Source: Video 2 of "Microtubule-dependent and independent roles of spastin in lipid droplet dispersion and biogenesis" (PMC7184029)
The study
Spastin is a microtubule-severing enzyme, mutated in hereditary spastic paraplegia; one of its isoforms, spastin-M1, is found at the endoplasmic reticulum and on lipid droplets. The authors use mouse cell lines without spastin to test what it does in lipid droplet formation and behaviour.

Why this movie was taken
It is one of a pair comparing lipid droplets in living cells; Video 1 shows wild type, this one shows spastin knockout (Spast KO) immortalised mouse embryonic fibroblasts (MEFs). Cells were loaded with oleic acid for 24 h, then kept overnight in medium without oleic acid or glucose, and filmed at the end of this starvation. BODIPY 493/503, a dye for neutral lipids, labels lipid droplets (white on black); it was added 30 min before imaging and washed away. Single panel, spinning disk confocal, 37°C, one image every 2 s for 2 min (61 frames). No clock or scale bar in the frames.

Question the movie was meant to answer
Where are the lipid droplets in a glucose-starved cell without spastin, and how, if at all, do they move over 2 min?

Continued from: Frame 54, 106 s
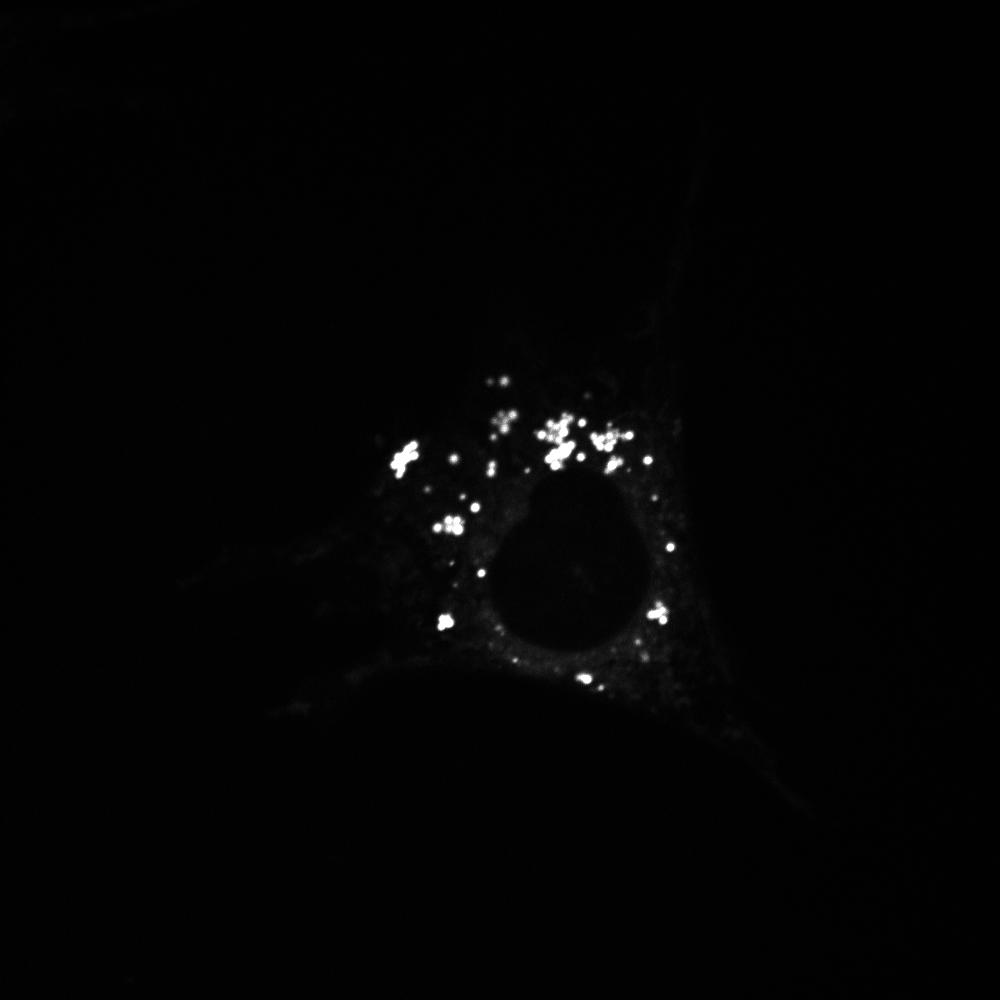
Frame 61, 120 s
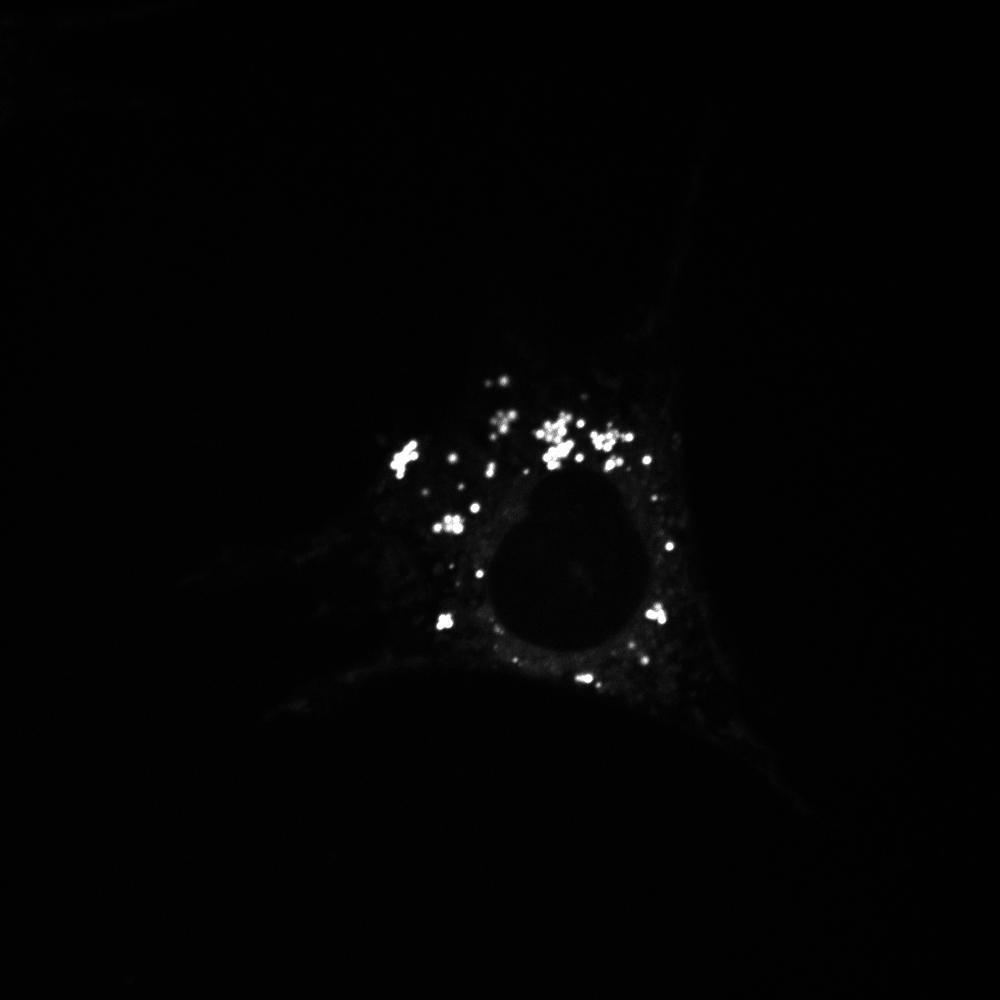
Without spastin, the cell ends the 2 min with its main clusters in place and only a few droplets on the move. Left of the nucleus, a small single droplet near the middle cluster creeps toward the outer cytoplasm by about 6% of a nuclear width, mostly before 116 s. That slow, steady path fits ER movement or a weak motor pull better than a fast microtubule run.

Below and to the right of the nucleus, the droplet that had faded sharpens and brightens again, abruptly in the last 2 s, supporting movement in depth rather than lipolysis. Its partner slips about 4% of a nuclear width along the nuclear border, getting hardly any closer to the nucleus. At the concave edge, the small droplet beside the bright pair loses more than half its brightness between 114 and 116 s and steps a few percent of a nuclear width inward, then regains most of it by 120 s, so it too probably dips out of focus and returns. The cluster right of the nucleus repacks, and the pair at the concave edge stretches apart again, so their contacts stay flexible and neither fuses.

In this knockout cell, then, droplets can move and reverse but barely disperse. Whether losing spastin causes that restraint requires the wild-type movie and more cells.

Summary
This Spast KO fibroblast stores neutral lipid in droplets that form at the ER. In other cells, motors, ER contacts and neighbouring organelles together set where droplets go. After overnight starvation the cell still holds many droplets, mostly in grape-like clusters on one side of the nucleus, with smaller groups and singles elsewhere. The main clusters keep their places for 2 min apart from a slight drift shared with the nucleus, but they are flexible: the compact group left of the nucleus turns by about 75° as a unit between 6 and 10 s, and the outermost one opens by 120 s. On the nucleus's right flank, a cluster moves nucleus-ward and takes in a neighbouring droplet at about 70 s.

A few small droplets travel, usually out and back. One below the nucleus runs at 4–8 s and is back beside its neighbour by 20 s, having overshot its start; another follows the nuclear border until 80 s, then retraces rather more than half its path by 88 s. Opposing motors or elastic ER tethers could explain this. Brightness changes of single droplets after 88 s probably reflect movement in depth. No fusion is visible.

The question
The movie answers the descriptive question clearly for this optical section of one cell. Most droplets sit in clusters on one side of the nucleus, extending into the outer cytoplasm, while few lie near the concave edge (0 s). The frames at 0, 58 and 120 s show the main clusters in nearly the same places, so the droplets scarcely disperse. Frames from 4–20 s and 74–88 s show short, reversing runs, so movement is possible without spastin.

It answers only partly how droplets move, because microtubules, ER and depth are not followed. In the wild-type cell of Video 1, droplets lie more singly, all around the nucleus and out into the processes, and their pattern changes faster: its correlation with itself after 30 s is about 0.23, against 0.66 here. That fits restraint without spastin, but it is one cell of each kind, differing in shape and droplet number, so many cells and a rescue are needed to show that spastin loss causes the clustering or restraint. In HeLa cells, spastin-M1 without its microtubule-binding domain makes droplets cluster near the nucleus [PMC4395272].

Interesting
1. Clustered droplets stay together without visibly merging, and one group turns as a unit. Shared ER, protein bridges or another organelle may hold them. I am confident of the cohesion, unsure of the cause. ER and droplet-coat markers, electron microscopy, or optical-tweezer pulling could test it.

2. Small droplets often return toward where they started. This could mean elastic tethering or a tug-of-war between kinesin and dynein; the overshoot at 20 s is not what simple recoil to a fixed point predicts. I am fairly sure of the reversals, but less sure of identity where droplets come close. Faster 3D tracking with ER and microtubule markers, plus nocodazole or motor inhibition, would help: recoil should survive motor loss, though nocodazole also alters ER.

3. The largest clusters gather at the narrow end of the pear-shaped nucleus. They might collect near the centrosome by dynein transport, or simply where the cytoplasm is thicker. The arrangement is clear here, the cause a guess. Centrosome staining, cell-thickness maps and dynein inhibition across many wild-type and knockout cells could separate these.

